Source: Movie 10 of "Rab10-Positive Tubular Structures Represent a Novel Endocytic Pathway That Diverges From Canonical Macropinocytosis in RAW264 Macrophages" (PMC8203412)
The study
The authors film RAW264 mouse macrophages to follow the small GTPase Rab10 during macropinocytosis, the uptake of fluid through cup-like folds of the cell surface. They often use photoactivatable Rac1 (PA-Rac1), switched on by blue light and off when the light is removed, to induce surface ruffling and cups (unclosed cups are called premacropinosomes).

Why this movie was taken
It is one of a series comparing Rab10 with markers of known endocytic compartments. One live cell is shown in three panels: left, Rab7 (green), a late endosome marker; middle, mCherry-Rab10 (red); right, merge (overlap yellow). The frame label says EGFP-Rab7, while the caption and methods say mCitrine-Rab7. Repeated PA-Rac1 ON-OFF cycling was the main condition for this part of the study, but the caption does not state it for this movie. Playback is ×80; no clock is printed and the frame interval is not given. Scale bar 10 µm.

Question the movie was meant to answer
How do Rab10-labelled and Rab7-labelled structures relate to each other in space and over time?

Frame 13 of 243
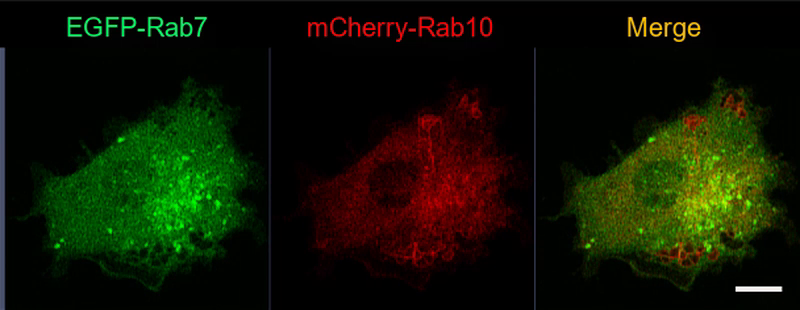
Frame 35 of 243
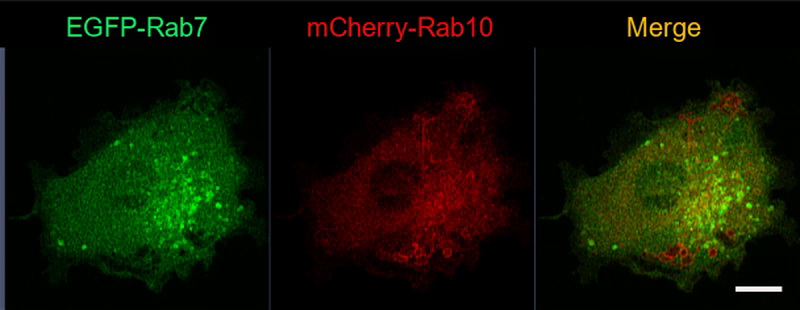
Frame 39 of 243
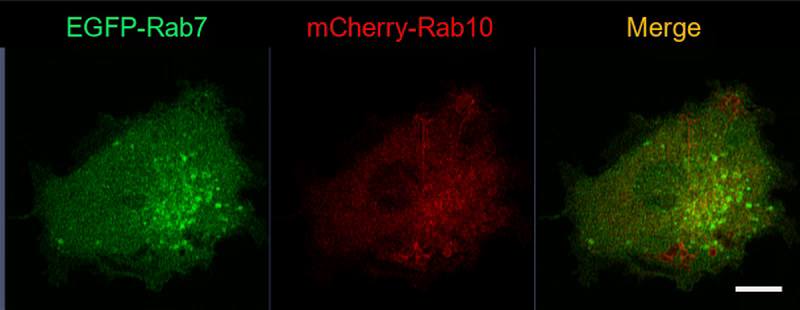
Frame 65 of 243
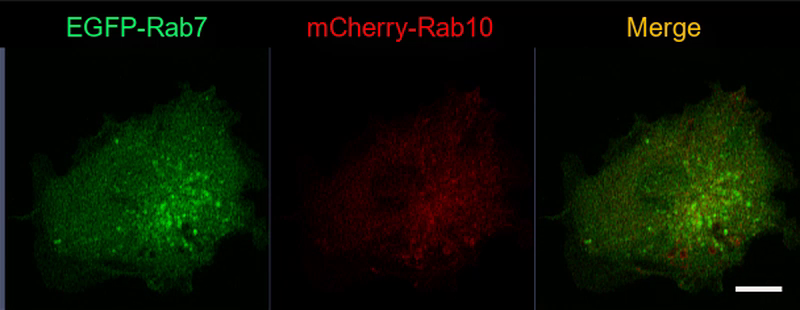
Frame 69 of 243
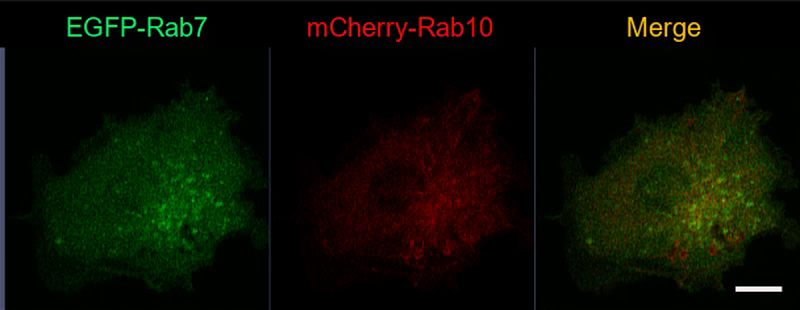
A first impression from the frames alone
The same order of events occurs at two separate sites: cup fades, tubule straightens, outer part disappears first. Seen: at 13-14 a walled Rab10 patch sits on a slightly irregular line. By 35-42 the patch is a thin cap and the line is straighter and thinner. At 49-65 the outer part weakens first while inner pieces remain. The third site repeats this order at 194-243. Inference: the repetition suggests a stereotyped programme, with membrane pulled under tension and then released or cut near the surface.

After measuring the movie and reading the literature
Two similar tubule stories, but no shared straightening
At 2 of 2 places examined in one macrophage, a Rab10-coated cup faded and a tubule then lost its surface end before its middle, but at neither place did a tubule straighten: at one site a straight tubule appeared beside a bent one, and tubules in other cells were not always lost in this order.

The first reader proposed one programme at two Rab10 cups: cup fades, tubule straightens, outer part goes first, as if membrane were pulled taut and cut near the surface. The whole order is present at 0 of 2 sites, because straightening fails at both. Tension and cutting could not be tested: the movie has no membrane or microtubule marker and only about 65 distinct images.

At the first site the cup fades from 1.00 to about 0.5 of cytosol brightness. The line below it does not visibly straighten. A bent line and a later straight line lie 1-2 micrometres apart. Ridge tracing against shifted strips finds the bent one up to frame 28, both at frame 35, and only the straight one from frame 39. The straight one grows inward over three images. The simplest reading is replacement by a second tubule, though clear overlap rests on one image. The straight tubule then loses its surface end about four images before its middle. Rows deeper than the middle dip early too, so loss is not simply from outside inward.

At the third site the tubule is straight when first traced, apart from one noisy point, and the cup peaks afterwards before fading. Outer segments vanish while the middle persists to the end. A second, wider measure still shows signal at the outermost end at frame 238, and the inner end may shorten too.

In other cells the results are mixed. In Movie 2 the central cup drains and its tubule then loses the outer end first, as proposed. The lower-left tubule does the reverse beside an undimmed cup, though a brightness drop coincides. A lower-right tubule is ambiguous. In Movie 14 tubules return to baseline while the cup stays bright. So outer-before-middle loss appears in 3 of 6 tubules or bundles measured: a possible tendency, not a rule. Movie 8 looks similar by eye, with EHD1-positive shafts fragmenting.

The source paper already reports several tubules per cup, shrinking cups and inward movement along microtubules, and says their fate could not be followed. I found no account of straightening, loss order or cutting. EHD1-linked splitting of recycling tubules is known, making detachment plausible but not shown.

My conclusion is normal cup-to-tubule conversion with variable tubule loss. Only the loss order and the replacement remain new, and neither is established. A membrane dye and aligned kymographs from many cells would settle them.

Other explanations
1. Stereotyped programme: tension straightens the tubule, then it is cut near the surface (about 5%). For: outer before middle in 3 of 6 measured. Against: straightening 0 of 2; Movie 2 lower-left inner segment 1.01 to 0.22 (f262-277) while the ring-side segment stays 1.88, 1.76 and the ring 236, 250 (a brightness drop falls in that interval; contrasts are local); Movie 14 tubules return to pre-tubule level by f144 with the cup at 95-106. Recoil, the needed test of tension, cannot be measured at this sampling.
2. Fission near the cup in some tubules, without a fixed programme (about 40%, compatible with the best explanation). For: outer-before-middle loss; Movie 2 centre outer segment 0.91 to 0.17 (f417-447) while the next stays 1.62; Movie 8 fragments by eye. Against: Rab10 leaving the membrane or the tubule leaving focus would look the same; both ends may shorten at sites 1 and 3.
3. Focus or brightness change (about 10% as main cause). For: dimming at f35-70. Against: local contrast; outer and middle rows of B part by four images.
4. One tubule that jumped sideways (about 15%). For: overlap clear in one image only. Against: B grows inward from the cup over three images.
5. Codec artefact for vertical line B (about 3%). Against: transient, in the merge panel, absent in green.

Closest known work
PMC8203412 (source, opened): nearest; same cup-to-tubule conversion with several tubules per cup. Left as new: only the outer-before-middle order of loss and the apparent replacement of one tubule by a neighbour, both unreplicated.
PMC4214196 (opened by keyword): EHD1, MICAL-L1 and GRAF1 support vesiculation of tubular recycling endosomes; related machinery, different compartment.
PMC8325962 (opened by keyword): JIP4/Phafin2 tubules on closed macropinosomes, citing Rab10-JIP4 tubulation on lysosomes; different compartment.
PMC7948492 (not opened, abstract): fission likely releases tubules from recycling endosomes.
No result of checks described the proposed order in title or opening.

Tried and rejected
Dimming as the cause of outer-first loss: not enough, given local contrast. Codec artefact for B: unlikely, merge and green panels. Drift as the cause of A becoming B: lateral drift 0.2 px or less against 4-9 px. First sampling of Movie 2 missed images; redone in a check.
Unfavourable or unusable measurements: a persistent ridge near x=428, y135-150 outlasts A, so A's end cannot be timed there; x=424, y165-180 is the nucleus edge. Movie 2 lower-right tubule: ring-side contrast falls 0.56 to -0.03 (f237-257) with the ring undimmed while inner rows reach 1.43, but it moves off the fixed path. Movie 14: faint tubule signal returns at f159-166, and inner signal falls slightly before outer. Movie 8 loss order was not measured.

